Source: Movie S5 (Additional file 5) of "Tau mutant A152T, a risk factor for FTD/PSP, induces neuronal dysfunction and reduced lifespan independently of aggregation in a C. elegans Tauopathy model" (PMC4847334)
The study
The authors express human tau, wild-type or carrying the A152T mutation, in all neurons of the nematode C. elegans, and examine the neurons and the transport of organelles inside them.

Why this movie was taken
It is the non-transgenic control (no human tau) for a set of movies comparing mitochondria between worm lines. The worm carries the reporter jsIs609 (Pmec-4::MLS::gfp), which puts GFP on mitochondria in the mechanosensory (touch) neurons, so the bright spots along the process are mitochondria. Adult worm, day 1 or day 3 (not stated which), anaesthetised in 2-3 mM levamisole; widefield epifluorescence, 63x, greyscale, single panel. The cell body is out of view to the left, so rightward is away from it. The white and pink arrows were added by the authors to mark individual mitochondria. Recordings were made at 3 frames per second for 2.5 min; the movie plays at 10x speed, and the exact time span of this clip is not stated. Scale bar 5 µm.

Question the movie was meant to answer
How do mitochondria behave over time in the touch neuron process of a worm without human tau: do they move, and if so in which direction, how far and how steadily?

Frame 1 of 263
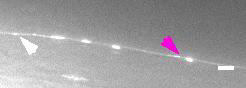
The touch neuron keeps mitochondria spaced along a long, thin process, where they supply ATP and buffer calcium far from the cell body. From other work, microtubules in axons run plus-end outward [PMC7375809], so kinesin-1 carries mitochondria away from the cell body and dynein carries them back. In these neurons only about a fifth of mitochondria move at any moment, mostly small ones [PMC8260276]. Tau binds the same microtubules and can disturb this traffic, so this worm without human tau sets the baseline: which mitochondria move, which way, how far and how steadily.

Here the process holds four bright mitochondria, roughly 2.5 to 4 µm long. The three nearer the cell body lie about 9 µm apart, centre to centre, and the fourth about 23 µm beyond them. Two small, dimmer mitochondria lie on the cell-body side of the first large one, and a third lies just short of the fourth. The authors mark the small one nearest the cell body and the one beside the fourth. Small mitochondria are plausible cargo and the large ones probable docked residents, but a single frame cannot show motion. The faint continuous line is probably weak GFP signal along the neurite, which shows the track is unbroken here. The blurred streak beside the process could be another neurite or autofluorescent tissue.

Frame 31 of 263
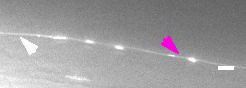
Traffic runs both ways along this process, while the large mitochondria stay parked. The four bright mitochondria and the tissue beside the process all shift about 1 µm together, so this is the worm drifting, not transport.

Relative to the parked mitochondria, the small mitochondrion marked nearer the cell body travels roughly 6 to 7 µm outward, in uneven bursts. The dimmer small one ahead of it also moves outward, by about 4 µm, until it touches the near edge of the first large mitochondrion, still visible as its own small spot. Docking, fusion or passing could follow.

The marked distal mitochondrion goes the other way, about 2.5 µm toward the cell body, opening its gap from the large mitochondrion. Kinesin-1 probably drives the outward runs and dynein the return.

At the stated tenfold playback, assuming 30 frames per second, this took about 10 s, or about 0.6 and 0.25 µm/s. In levamisole-treated larvae the averages are about 0.3 µm/s outward and 0.4 µm/s inward [PMC8260276], so these rates fit motor-driven transport. The guess that small mitochondria are the cargo now has support.

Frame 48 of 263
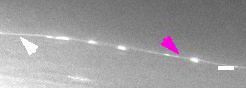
The marked small mitochondria each move in a quick run and then nearly stop, still heading in opposite directions, so transport here is intermittent. The outward one covers about 2 µm toward the first large mitochondrion within roughly the first six frames and closes up behind the dimmer small one that preceded it. That leader gets no further: held against the large mitochondrion, it slips back about half a micron relative to it, so the bright bridge between the traveller and the large mitochondrion is a third organelle. By the end the two small ones are starting to blend into one elongated signal. Close apposition, tethering or the start of fusion could all look like this in widefield, and nothing yet shows that their membranes have joined.

The distal mitochondrion moves another 2.3 µm or so toward the cell body relative to the large one it left, mostly in the first ten frames, then slows to nearly nothing. The large mitochondria keep their spacing as the worm drifts another 0.8 µm.

At tenfold playback, assuming 30 frames per second, the outward run approached 1 µm/s, in the kinesin range. The slowing probably reflects motors detaching, opposing motors or local anchoring. The organelles ahead might also obstruct the outward traveller, but the distal one slows with no bright mitochondrion nearby.

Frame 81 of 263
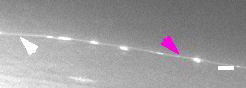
The distal mitochondrion pauses and then resumes its trip toward the cell body, while the two outward movers stall together. The returning mitochondrion barely moves for about the first ten frames, then advances in uneven steps, with about 1 µm covered in the last six. It gains roughly 3 µm relative to the large mitochondrion it left, nearly 8 µm since the start. Restarting in the same direction suggests its earlier slowing was a reversible pause, with dynein probably re-engaging, rather than permanent docking.

Behind the first large mitochondrion, the traveller and the small one ahead of it can no longer be told apart after the first few frames, and form one longer signal, about as bright as the two combined. A clear gap opens between this signal and the large mitochondrion and widens by about half a micron, so neither has visibly joined the large one. The pair may be pressed together, tethered or fused, and held by local anchoring or opposing motors.

A small mitochondrion beyond the most distal large one moves only with the worm's drift, so small size alone does not mean mobility. A bright spot now at the cell-body end may be a mitochondrion arriving, but drift could also bring it into view.

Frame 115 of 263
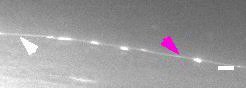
The returning mitochondrion now makes its longest sustained run toward the cell body, covering about 5.5 µm relative to the parked mitochondria and roughly 13 µm since the start. It does not reverse: it moves briskly over the first 11 or so frames, slows to about half that speed in the middle, then speeds up over the last six. At tenfold playback, assuming 30 frames per second, it averages near 0.5 µm/s. This supports the earlier reading of a reversible pause and suggests dynein stays engaged, with the slower stretch probably reflecting fewer active motors or some opposing kinesin pull.

It is now about 6 µm from the third large mitochondrion, so the next stretch should show whether a parked neighbour stops it or lets it pass.

The two outward movers remain stalled as one elongated signal behind the first large mitochondrion, with little change in spacing, so their arrest looks local rather than a process-wide loss of transport. The bright spot at the cell-body end has not advanced beyond the drift, so it gives no evidence of a new arrival.

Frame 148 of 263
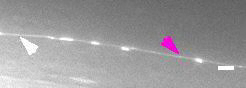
The returning mitochondrion pauses a second time and then runs again toward the cell body, so its trip is a repeated stop-and-go with no net reversal. Having just sped up, it holds at about 6 µm from the third large mitochondrion for roughly the first 16 frames. It then covers about 3.5 µm in the last 17, slightly faster toward the end, for a total of about 17 µm. At tenfold playback, assuming 30 frames per second, this run is about 0.6 µm/s.

The pause happened with no bright mitochondrion nearby, so an organelle blockade is an unlikely cause. Dynein probably disengaged or met opposing kinesin or a local anchor, then re-engaged.

The traveller now meets the edge of the parked mitochondrion without having slowed. It lies slightly toward one side, so it may slip past, but docking or fusion remains possible.

The stalled outward pair stays behind the first large mitochondrion, but in the last several frames its signal resolves into two touching spots, the brighter one on the outward side. Two organelles coming apart again would look like this, and so would division of one they had formed by fusing.

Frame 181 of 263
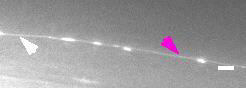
The stalled pair behind the first large mitochondrion separates: the brighter, outer mitochondrion resumes its outward run, while the dimmer one stays behind. The departing one covers about 2 µm in roughly a dozen frames, near 0.5 µm/s at tenfold playback and 30 frames per second, and then merges in signal with the large mitochondrion. Kinesin-1 probably re-engaged on this organelle alone, so the stall was reversible. Docking, fusion or passage over the large one would look alike. The dimmer one nearly holds its place, then begins to back toward the cell body in the last few frames. Its brightness suits the dim leader and the departing one's suits the marked traveller, but their order along the process suggests the opposite, so identity is uncertain.

The returning mitochondrion passes the third large mitochondrion instead of docking there, so a parked organelle does not block this track. It becomes indistinguishable from its neighbour for roughly ten frames, then a small mitochondrion emerges on the cell-body side and ends a little over 3 µm beyond it. Steady direction makes this most likely the same organelle, now near 23 µm in total. Dynein probably carried it along microtubules beside the resident. In larvae, some moving mitochondria cross residents and others contribute fluorescence to them [PMC8260276], so a brief fusion cannot be excluded.

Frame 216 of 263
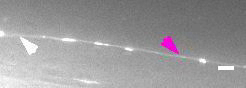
The small mitochondrion left behind by its departing partner proves bidirectional: it backs about 3 µm toward the cell body over some 29 frames. It then turns outward again, regaining roughly 1 µm in the last six. The parked mitochondria drift less than 0.5 µm, so this is real transport. It shows that this organelle is not anchored to the site where it stalled, nor tethered to the large neighbour. Dynein and kinesin-1 probably both act on it, with the balance between them switching.

The returning mitochondrion keeps going toward the cell body and closes on the second large one, advancing about 3.5 µm for a total near 26 µm. It goes fastest in the first six frames and slows to a creep over the last dozen, averaging about 0.3 µm/s at tenfold playback and 30 frames per second. Their signals now almost touch. Having passed one parked mitochondrion, it may pass this one too; docking is also possible.

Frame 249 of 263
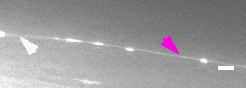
The bidirectional mitochondrion sustains its renewed outward run, so its turn was not a brief wobble. It regains about 4 µm toward the first large mitochondrion after allowing for drift, more than its earlier retreat. It averages about 0.35 µm/s at tenfold playback and 30 frames per second, and slows over the second half. Kinesin-1 has probably regained the upper hand on this organelle.

The returning mitochondrion slides over the second large one, and the pair shortens from the distal side by nearly 2 µm until they cannot be told apart. Only in the last few frames does the signal lengthen slightly toward the cell body, perhaps the start of another passage. Docking or fusion remains possible until a separate organelle emerges.

The first large mitochondrion itself edges outward, by about 1 µm at its near end and 1.5 µm at its far end, mostly in the middle third, while the third and fourth show only drift. Its signal lengthens by about half a micron, with a dimmer tip at the far end. The small mitochondrion that had merged with it may be overlapping it and starting to emerge outward, but movement of the near end suggests the large one shifted too. Calling it parked is therefore too strict.

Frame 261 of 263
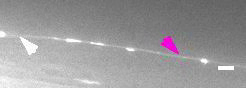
The returning mitochondrion probably emerges past the second large one, repeating its earlier passage. The merged signal lengthens by nearly 1 µm toward the cell body while its distal edge keeps close to the drift, and a bright lobe now stands out on the cell-body side with a narrow waist behind it. The signal is not fully divided, so stretching of the resident, docking or fusion remain possible. If this is the same organelle, it has travelled around 30 µm with no net reversal, probably under dynein.

The bidirectional mitochondrion stops its renewed run and slips back about 0.7 µm toward the cell body, mostly after the first four or so frames. Its signal dims and spreads along the process, so the exact distance is uncertain. This looks like another switch in the balance between kinesin-1 and dynein.

The first large mitochondrion holds its new position and length, so its shift was a brief step, and no separate small mitochondrion has emerged from its far side. This control worm's process thus supports persistent stop-and-go return, hesitant outward movement with reversals, and mostly stationary residents.

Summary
Touch neurons keep most mitochondria at stations along the process while motors carry a few small ones between them. From other work, kinesin-1 drives outward movement and dynein the return; neither is labelled here. At the stated tenfold playback, assuming 30 frames per second, the clip spans about 88 s.

The four large residents mostly showed only the worm's drift, though the first stepped about 1 µm outward near 75-81 s. The marked outward traveller ran about 8-9 µm by 16 s, caught up with a dimmer small mitochondrion ahead of it, and stalled with it behind this resident as one signal. Near 52-56 s one of the two, the brighter, ran on about 2 µm and merged in signal with the resident. The dimmer one backed up about 3 µm around 60-70 s, regained about 5 µm, and slipped back slightly at the end.

The returning mitochondrion travelled about 30 µm toward the cell body without net reversal. It paused near 16-19 s and 38-43 s, passed the third resident near 50-60 s, and overlapped the second from about 72 s, probably emerging at the end. Motor engagement, opposing pull and local anchoring probably set this stop-and-go pattern.

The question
Mitochondria do move without human tau, in both directions, but unsteadily, and most of the large ones stay put. Frames 1-48 show opposite movements by the two marked small mitochondria. Frames 48-216 show the long return trip, about 26 µm by then, with pauses and one passage. Frames 144-168 show the stalled outward pair separating and one member resuming. Frames 181-261 show the other reversing more than once. The marked traveller's net outward gain is roughly 8-11 µm, depending on which of the pair it was.

The movie answers clearly for direction and intermittency, but only partly overall. Distances are drift-corrected estimates, identity is uncertain where signals overlap, and speeds (about 0.2-1 µm/s) depend on the assumed playback rate. One process cannot give a typical moving fraction or show any effect of tau.

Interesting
First, the returning mitochondrion passed a parked one (frames 148-181). Residents may leave microtubules free alongside them. I am fairly confident of passage, though brief fusion and separation could look alike: in levamisole-treated larvae some moving mitochondria cross a bleached resident and others contribute fluorescence to it [PMC8260276]. Photoconverting the traveller's matrix label would show whether contents mix here.

Second, small mitochondria differed: the returning one kept its direction after each pause, while the one left behind by the outward pair switched. Their motors or adaptors may be regulated differently, and the returning one might be bound for degradation. The behaviour is clear, the cause speculative. Imaging tagged dynein, kinesin-1 and mitophagy markers, plus partial motor loss, would test this.

Third, two small mitochondria met behind the first resident, shared one signal for about 30 s, then came apart, one going outward into the resident's signal and one backing away. Close contact followed by separate motor engagement, or fusion followed by division, could explain this. The resident's later outward step and dimmer far tip may be the merged organelle starting to emerge, which is a guess. Super-resolution imaging and fusion or fission mutants (fzo-1, eat-3, drp-1) could distinguish these.

